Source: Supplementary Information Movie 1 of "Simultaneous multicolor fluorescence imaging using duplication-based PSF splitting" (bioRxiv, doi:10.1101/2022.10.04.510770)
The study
The authors built the "Circulator", an optical add-on that splits the light of each fluorophore into copies of its normal spot. A single-colour emitter appears as two spots (lobes), whose relative position depends on its emission colour, so several dyes can be recorded together on one camera.

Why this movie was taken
It shows recorded camera data from the three-colour DNA-PAINT experiment, in which dye-carrying DNA strands bind transiently to antibody-labelled targets: microtubules (ATTO643), vimentin (Abberior Star 488) and clathrin (Cy3B; the paper's labels agree on these). The cells are human fibroblasts according to the Methods, but COS-7 according to the main text. Single greyscale panel, all three dyes together; TIR illumination. Gold particles (90 nm) were added as drift markers and appear as four-lobe spots. Exposure 50 ms per image in the experiment; projected camera pixel 108.3 nm. No clock or scale bar is visible, and the movie's frame interval and any rescaling are not stated.

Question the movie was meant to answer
What do the emitters look like in the camera images through the Circulator, and where and when do spots appear over time?

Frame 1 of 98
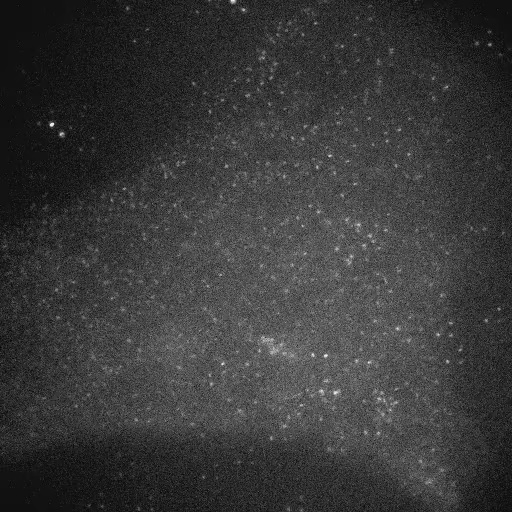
The system is a flat, adherent cell, almost certainly fixed because antibodies mark its microtubules, vimentin filaments and clathrin. In life, microtubules serve as transport tracks, vimentin intermediate filaments give mechanical resilience, and clathrin assembles coats on budding membrane pits. Here these structures are held as static scaffolds carrying DNA docking strands. Dye-bearing imager strands diffuse in solution, hybridize briefly and leave. A bound strand stays put long enough to register as a spot, while free strands blur into background. TIR illumination favours targets near the coverslip. Spots that come and go should therefore report strand exchange, not cytoskeletal remodelling or endocytosis.

At this moment only a small fraction of sites is occupied: discrete spots are scattered over the hazy cell footprint, which fades into darker, probably cell-free regions. The haze probably combines unbound imagers, out-of-focus binding and autofluorescence. Several spots sit in close pairs, as expected when the Circulator duplicates one emitter, so spots cannot be counted as molecules. An irregular bright patch within the cell suggests locally crowded binding, but its target is uncertain. The much brighter spots beyond the cell edge are probably a gold marker. Filaments cannot yet be traced; they would emerge only from many accumulated binding events.

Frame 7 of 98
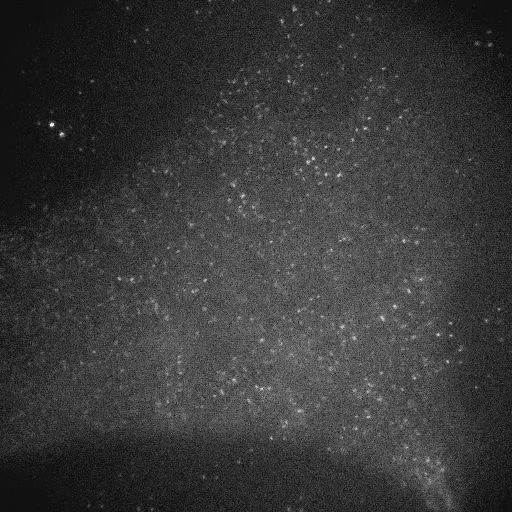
Imager strands are exchanging across the labelled scaffolds: most spots inside the cell have been replaced over these six steps, while the cell outline and haze stay put. Turnover without movement of the cell supports reversible hybridization on a fixed specimen. Some strands stay longer than others. A close pair in the cell's left half appears by frame 5 and is still there now, as expected if one bound dye yields both lobes, whereas many spots last only one frame. The displayed interval is unknown, so this gives no dwell time.

The irregular patch weakened by frame 2 and was gone by frame 3, so it was not a lasting dense target; it was probably a brief cluster of bindings or a passing dye-bearing aggregate. Fixed four-spot groups near and beyond the right cell edge fit gold markers and show no obvious drift. Correcting the earlier note, the bright pair at the top was probably not gold, because it disappeared, while the left pair persists.

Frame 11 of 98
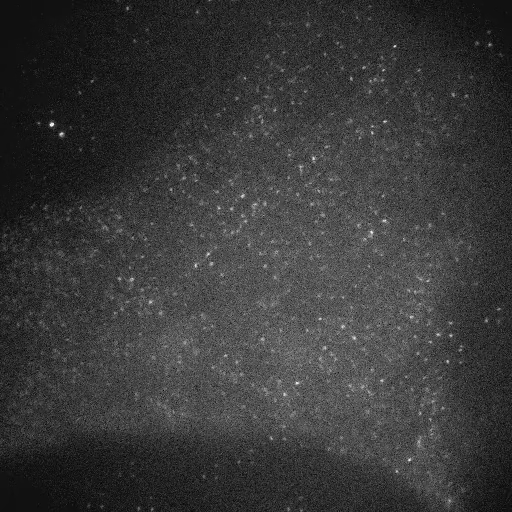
Imager strands keep exchanging across the fixed scaffolds, with most sites changing occupant while the cell outline stays put. Some complexes last longer: one pair in the lower cell interior appears in every frame here, and another nearby appears at frame 8 and has faded by frame 10, both spots together, as expected for two lobes of one bound dye. Pairs recur in about three orientations: level, sloping down and, most often, sloping up. This probably reflects different emission colours, so microtubule, vimentin and clathrin strands may be binding in parallel, but I cannot assign an orientation to a target. Duplication can also make short rows look like filaments.

At a gold marker by the cell edge, two lobes in a sloping-down pair flare at frames 9–10 and are nearly back to their steady level now, while the other two lobes do not change. A dye strand or aggregate may have briefly stuck there, or the particle's signal fluctuated in one colour. The flare rides on a permanent four-lobe signal, unlike the earlier top pair, which vanished into the background, so that pair was probably not gold.

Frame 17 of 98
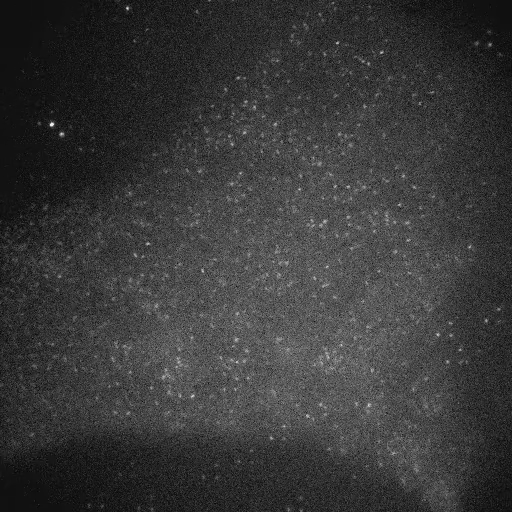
Imager strands keep sampling the fixed scaffolds, and here successive bindings begin to trace a possible filament. From frames 12 to 15, spots appear one after another along a shallow diagonal through the lower-central cell, some at new positions farther along the same line. Neighbouring docking sites on one microtubule or vimentin filament would give this sequence; a chance alignment, helped by lobe duplication, remains possible. At its lower end, spots recur in a small area through to the current frame, suggesting either locally dense docking sites or longer-lived complexes.

To the right of the cell centre, one sloping-up pair persists into frame 12, when a parallel pair appears beside it; both fade by frame 13. Matching orientation suggests two emitters of the same colour.

The marker at the cell edge flares again, in frames 12–14, only in its sloping-down pair. One dye colour sticking there fits better than whole-particle defocus, though a colour-specific fluctuation could also explain it.

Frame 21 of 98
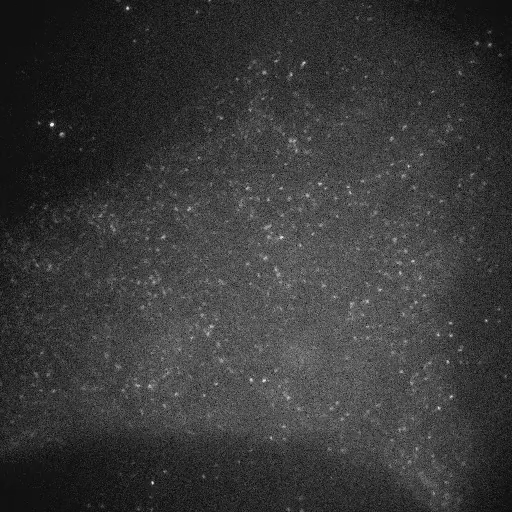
Imager strands keep exchanging on the fixed scaffolds, with quick and long-lived occupancy side by side. A tight cluster in the lower right-centre at frame 17 has dispersed by frame 18, and a bright sloping-up pair nearby appears at frame 18, falls to about half its brightness in both lobes at 19 and is gone by 20. By contrast, a sloping-up pair high in the cell appears by frame 19 and holds both lobes through now, while a level pair in the lower left interior lasts from frame 17 to 20 and is gone here. Two orientations that each persist fit stable hybrids of different dyes, though rapid rebinding at one site would look the same.

Near the cell centre, a small group of spots brightens from frame 19 to now with changing members, so several neighbouring docking sites are probably being sampled. A clathrin coat or filament crossing could supply them, but the target is unresolved.

Below the cell edge, a bright spot with a fainter sloping-up partner appears only now, probably nonspecific sticking to glass. Such off-cell events are sparse, supporting largely specific binding inside the cell.

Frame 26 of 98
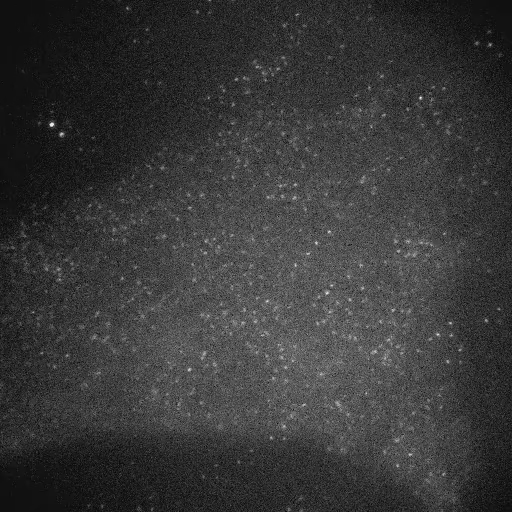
Imager strands are now binding in succession along what may be one filament to the right of the cell centre. A few spots light up there at frame 24; by frame 25 they form a diagonal row with a bright sloping-up pair farther down the line, and that pair still holds both lobes now as two fainter spots appear just beyond it. Docking sites along a microtubule or vimentin filament would give this extension. However, the row runs nearly parallel to the sloping-up pairs, so duplication exaggerates the alignment. Nothing is growing: new sites are being occupied on a fixed track.

Near the upper cell edge, another diagonal chain is clear at frame 24 and partly refilled by different spots through now, again suggesting dense sites along the cell margin.

Longer-lived complexes also end: a level pair in the lower interior, bright through frame 23, dims in both lobes at 24 and is gone by 25, as expected when one dye strand leaves. The off-cell spot had left by frame 22, fitting brief nonspecific sticking.

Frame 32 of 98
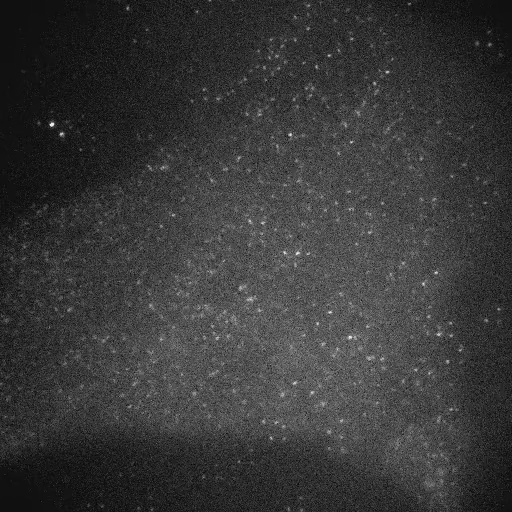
Imager strands keep exchanging on the fixed scaffolds, and the diagonal row seen right of the cell centre now looks simpler than I described. Its four spots hold position through frame 27 and are gone by frame 28. Their spacing fits two parallel sloping-up pairs, so probably just two same-colour dyes; my reading of successive binding along a filament there is weakened.

Stronger filament candidates lie in the upper cell, where the left-hand chain is still populated and a second chain to its right is now clear. Both span several lobe spacings, so duplication of one emitter cannot produce them, and repeated occupancy suggests aligned docking sites, probably on microtubules or vimentin.

Just left of centre, a sloping-down pair appears at frame 27 and holds both lobes through now, brightening on the way, as a stable hybrid, perhaps joined by a close neighbour, would. Farther right, a level group is occupied throughout, brightest in frames 31–32. Rebinding among closely packed sites could maintain it, perhaps on a clathrin coat, but a long-lived hybrid is also possible.

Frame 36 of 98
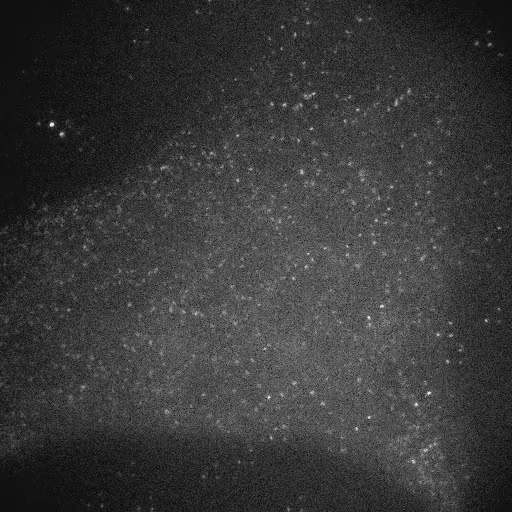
Imager strands keep exchanging, and several sites described earlier have emptied. A bright level pair near the cell centre, present only at frame 32, is gone by 33, while the sloping-down pair left of it holds both lobes through frame 34 and has nearly faded by frame 35, as expected when one dye strand leaves. The level group farther right is still bright in frames 33–34, as a crowded patch of spots builds around it and below; both the patch and the group's brightest member have largely cleared by 35. This was probably a burst of neighbouring bindings, though a passing aggregate could look similar.

Several separate sloping-up pairs with closely matching spacing now stand out across the right and lower-right interior and protrusion, suggesting emitters of one dye at different places. The protrusion itself is crowded from about frame 34 to now.

The two upper chains thin out after frame 33. A short row lower in the upper right appears by 35 and persists, but at a shallower angle, so it neither refills nor argues against the right-hand chain.

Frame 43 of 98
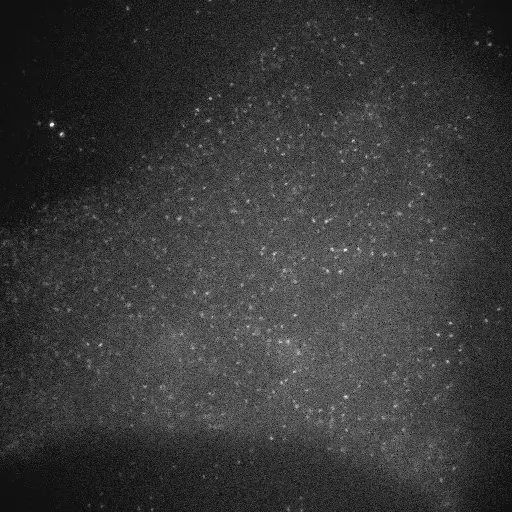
Imager strands keep exchanging on the fixed scaffolds, and two new alignments appear. In the upper right-centre, a few spots at frame 41 become a long diagonal row by 42 that has largely emptied now. Right of centre, part of a level row is occupied at frame 42 and extends toward the cell centre now, with a parallel level pair below. Each row spans several lobe spacings, so it needs more than one emitter. Sites on one filament could supply them, but each row parallels a lobe orientation, so duplication strengthens the impression.

Among the sloping-up pairs, the one in the right interior holds both lobes through frame 38 and has faded by 39, while the bright pair in the lower-right protrusion has gone by 37, as expected if different hybrids dissociate independently. Spots crowd that protrusion through frame 39 but are sparse now, although its haze remains: occupancy has fallen, without evidence of structural loss. Markers stay in place, so drift does not explain the turnover.

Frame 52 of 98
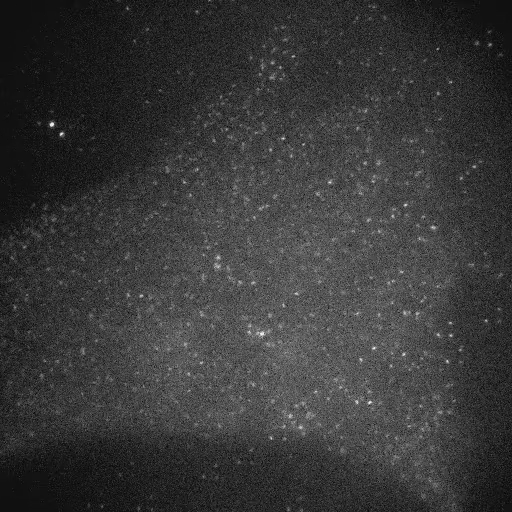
Imager strands keep exchanging on the fixed scaffolds, and the cell's upper tongue now offers better evidence for aligned docking sites. A steep row fills there by frame 46, is still populated by different spots through 49, and has broadened into a small cluster by 51 to now. It is steeper than the sloping-up lobe pairs, so duplication alone would not create its direction. Repeated sampling of filaments bundled in a narrow protrusion, probably microtubules or vimentin, would explain it.

A dim row right of centre at frame 49 also runs shallower than those pairs, but it is gone by 51. The diagonal row at frame 45 parallels them and empties by 46, so it is weaker evidence.

The lower-right protrusion is crowded again in frames 46–47, confirming that its earlier quiet spell was low occupancy, not lost structure. Conversely, the level row near the centre has lost most of its spots by 46. In the lower centre, a tight bright group appears only now, probably several neighbouring bindings; its target is unresolved.

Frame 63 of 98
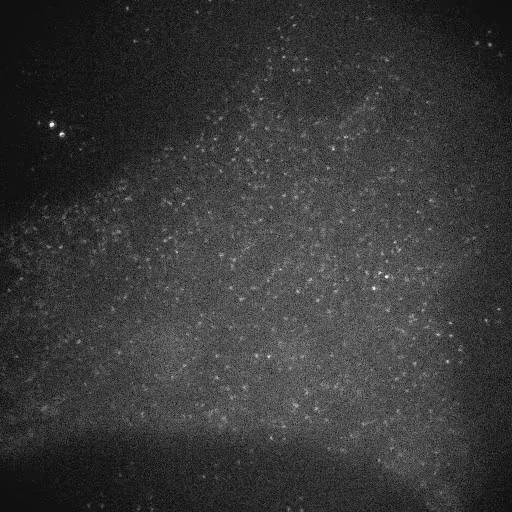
Imager strands keep exchanging on the fixed scaffolds, and repeated binding in the same areas now says more than any single row. In the upper tongue, spots crowd at frame 54, thin by 56, and different spots lie along its steep axis from 59 to now. This strengthens the case for bundled microtubules or vimentin there. Across the dark notch, a diagonal row appears at frame 59 and a longer one runs there now, suggesting aligned sites along that margin; it slopes close to one lobe orientation, so this is weaker evidence.

In the lower centre, the bright group was no single event: spots recur there to frame 57, then mostly clear by 59. A level row extending rightward is prominent only at 56. Nearer the lower edge, another patch is resampled throughout, with many sloping-down pairs; it probably holds dense docking sites for one dye, its target unresolved.

Right of centre, two parallel sloping-up pairs, faint at frame 60, are bright at 61–62; one has gone now and the other is at most dim. A matching pair lights farther right now: separate binding events, probably of one dye, rather than movement.

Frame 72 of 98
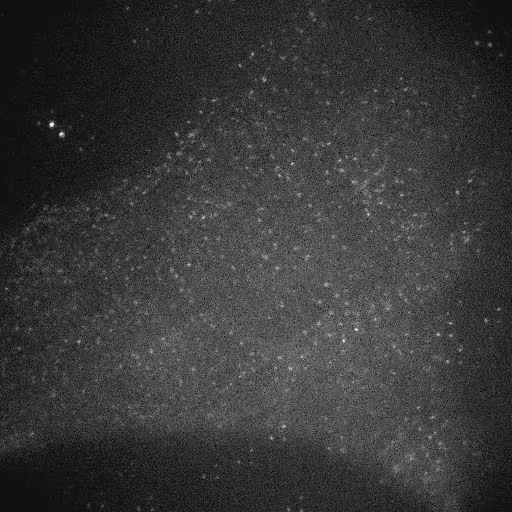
Imager strands keep exchanging on the fixed scaffolds, and the upper tongue gives its clearest alignment yet. A narrow steep row runs to the tongue's tip at frame 67, different spots crowd the same axis at 69, and few remain by 71. Recurrence along an axis steeper than the sloping-up lobe pairs again favours bundled microtubules or vimentin there. Now the crowding lies lower, along the left cell margin; this is a different set of sites being occupied, not movement.

Crowding and single-dye residence separate well near the centre. A tight cluster right of centre at frame 65 loses most members by 66, leaving a sloping-up pair that is gone by 67. Closer to the centre, a level pair lasts from 65 to 68 and is gone by 69, so the hybrids appear to dissociate independently. A passing aggregate would probably vanish all at once.

Two patches in the upper right fill mainly at the current frame; their targets are unresolved. The lower-right protrusion, sparse around frame 69, is refilling now, consistent with repeated sampling of intact sites.

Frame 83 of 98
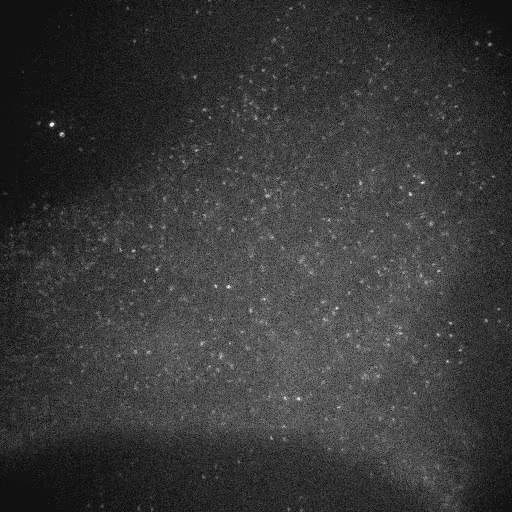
Imager strands keep exchanging on the fixed scaffolds, and single hybrids now stand out by how long they stay. In the right interior, a bright sloping-up pair appears by frame 77 and keeps both lobes through now, longer than most pairs, though some fainter ones have lasted more than twice as long. Its shared persistence fits one stable hybrid, though rapid rebinding is possible. Level pairs instead appear at separate sites: in the lower centre at frame 77, nearby at 79, and two elsewhere now. Their spacing matches and the right lobe is brighter each time, so these are probably separate bindings of one dye, not a moving molecule.

A long diagonal row runs right of centre at frame 74, with spots remaining near its lower end through 77 before most are gone by 81. It parallels sloping-up lobes, so it is weak filament evidence. The upper tongue is resampled along its steep axis again, whereas the lower-right protrusion, crowded at 74, is sparse now with its haze intact.

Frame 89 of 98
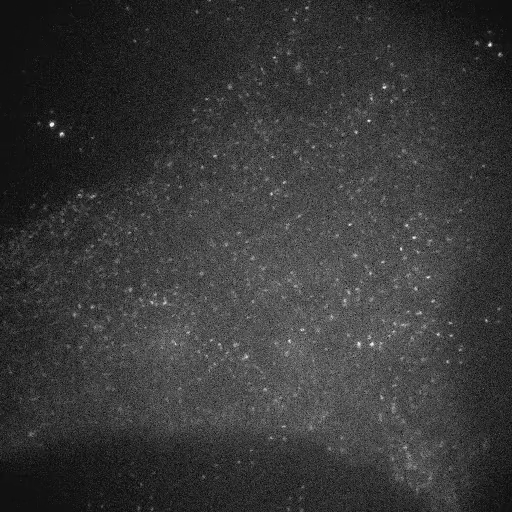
Imager strands keep exchanging on the fixed scaffolds, and individual hybrids end independently. The bright sloping-up pair in the right interior holds through frame 84 and has lost both lobes by 85. A lower-left level pair, faint at 83, is bright at 84–85, dims in both lobes at 86 and is gone by 87. Another level pair appears in the lower right-centre at 87 and still keeps both lobes, probably one stable hybrid.

Below the centre, a sloping-up pair at frame 88 has each lobe doubled in the same way, suggesting two neighbouring molecules of one dye. By now one copy has vanished from both lobes while the other stays at unchanged brightness: one strand has left and its neighbour has not, the plainest sign here that the paired spots share one emitter. Several sloping-up pairs with matching spacing occupy the right and upper interior now, probably separate bindings of one dye.

A loose cluster right of centre at 86 mostly clears by 87, whereas the lower-right protrusion is crowded again. The upper-right gold marker's sloping-down lobes brighten by 86 and stay bright, probably from dye sticking there.

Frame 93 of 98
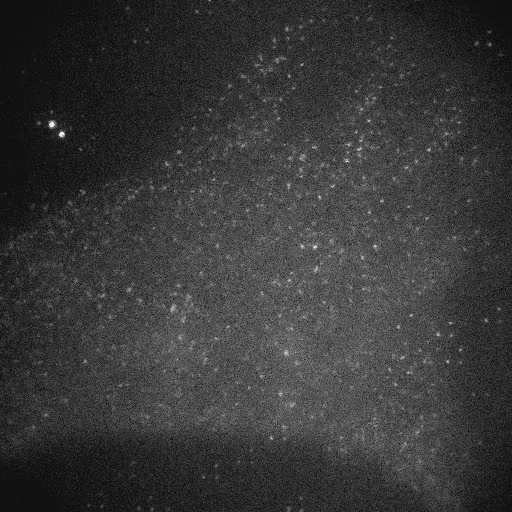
Imager strands keep exchanging on the fixed scaffolds, and hybrids of different apparent colours end and begin independently. The level pair in the lower right-centre has all but gone by frame 90, as another appears high in the interior, brightens at 91, drops to about half in both lobes at 92 and is faint now. A sloping-up pair in the right interior holds both lobes through 90, then leaves. In the lower centre, a bright spot with a fainter sloping-down partner stays from 91 to now, probably one longer-lived hybrid of another dye.

A steep row in the upper right interior fills from frame 92 to now. It is steeper than the sloping-up lobes, so aligned docking sites, probably on microtubules or vimentin, explain it better than duplication alone. The upper tongue is resampled throughout.

The upper-right marker's sloping-down lobes dim to their usual level by 91, fitting a dye strand or aggregate that stuck and left. The left marker brightens now, faintly in its other two lobes as well, so that change looks more like the particle's own signal. The markers change at different times, so neither is a field-wide effect.

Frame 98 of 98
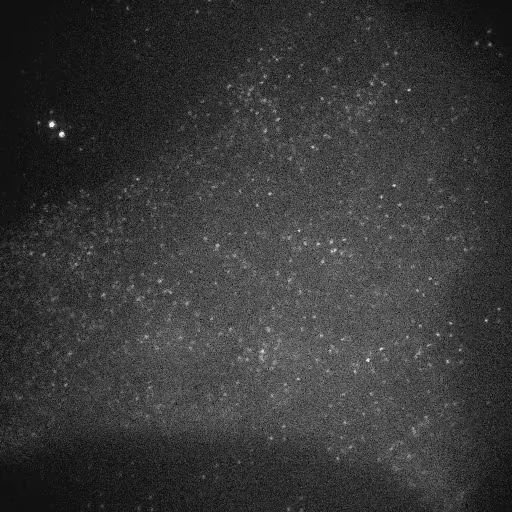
Imager strands keep exchanging on the fixed scaffolds to the end of the movie. A bright level pair in the lower right-centre appears at frame 94, dims in both lobes at 95 as similar level pairs light to either side, and is gone by 96. The shared dimming fits one dye's two lobes; the others are probably separate bindings of the same dye.

The lower-centre site stays occupied to frame 96, but its neighbours change, so rebinding at dense sites now competes with my single-hybrid reading. The upper right's steep row also fails to recur clearly: spots there follow a shallower diagonal by 95 and again now, weakening that filament reading. The upper tongue, by contrast, crowds again at 97 and thins now.

Right of centre, a loose group fills from 97 to now, its target unresolved. Outline and markers stay put throughout, so this is turnover of bound strands, not cellular motion; tracing filaments would require accumulated localizations.

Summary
Antibodies carry DNA docking strands to microtubules, vimentin and clathrin in a cell that is almost certainly fixed. Dye-bearing imager strands hybridize there briefly, registering as spots while bound, then leave. Throughout frames 1–98 this exchange continued at a steady overall level: about 44% of spots were still present one frame later, 28% after two and 5% after ten, while the cell outline and gold markers held position. The movie therefore shows turnover of bound strands, not filament growth or endocytosis.

Some occupancies lasted longer. A sloping-down pair in the left interior held both lobes for 17 frames (17–33), as did a level pair at the far left (28–44); a bright sloping-up pair in the right interior lasted from 77 to 84. Below the centre, one of two neighbouring same-colour emitters left between frames 88 and 89, losing both its lobes together while its neighbour stayed. Local crowding also rose and fell: the lower-right protrusion was crowded around 34–37, 46–48, 74 and 87–89 and sparse around 43, 69, 83 and 94. Spots recurred along the upper tongue around frames 46–49, 59–63 and 67–69, probably reflecting bundled filaments. Several other apparent rows did not recur and remain doubtful. The interval between displayed frames is unknown, so these durations cannot be converted into dwell times.

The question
The movie answers this largely. Emitters appear as paired lobes that come and go together, in exactly three spacings: sloping up (most, about 110 pairs per frame after subtracting chance alignments), sloping down (about 33) and nearly level (about 13). These probably reflect the three dyes, but without a calibration I cannot match one to ATTO643, Abberior Star 488 or Cy3B. Sloping-down pairs are usually brighter in their left lobe. Gold markers show four-spot groups in every frame, with unequal lobe brightness; single lobe pairs flare on some of them, probably from dye sticking there.

Spots appear throughout the cell footprint from start to end and are at least fifty times sparser outside it, apart from fixed markers. Most bright sloping-up and level pairs last one or two frames. Crowding often makes pairing ambiguous, so molecules cannot be counted, and the targets stay unassigned.

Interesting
First, when sloping-up pairs from all 98 frames are pooled, one position per pair, they outline filament-like rows along the upper tongue and beside the notch. Neighbouring bindings separated in time in the tongue prefer its long axis, which the cell interior does not show. Counting each pair once removes duplication as the cause. The axis does include the lobe direction, so individual rows remain weaker evidence than the pooled map. I am fairly confident of aligned sites, but cannot tell microtubules from vimentin. A colour calibration would test it.

Second, occupancy differs between orientations: bright sloping-down pairs lasted 3.8 frames on average, against about 2.4 for sloping-up and level pairs, and only 19% lasted a single frame against about 40%. Strand-specific stability would explain this; dye brightness affecting detection, or rapid rebinding at dense sites, could too. Dwell times for each dye at a known frame interval and several imager concentrations would separate these.

Third, crowding in the lower-right protrusion came and went while its haze remained. Its frame-to-frame variation was no larger than random binding would give, nor than that elsewhere in the cell, so chance on dense docking sites is sufficient. Nonspecific binding is a known DNA-PAINT background [PMC7820506]; a no-antibody control would measure its share here.

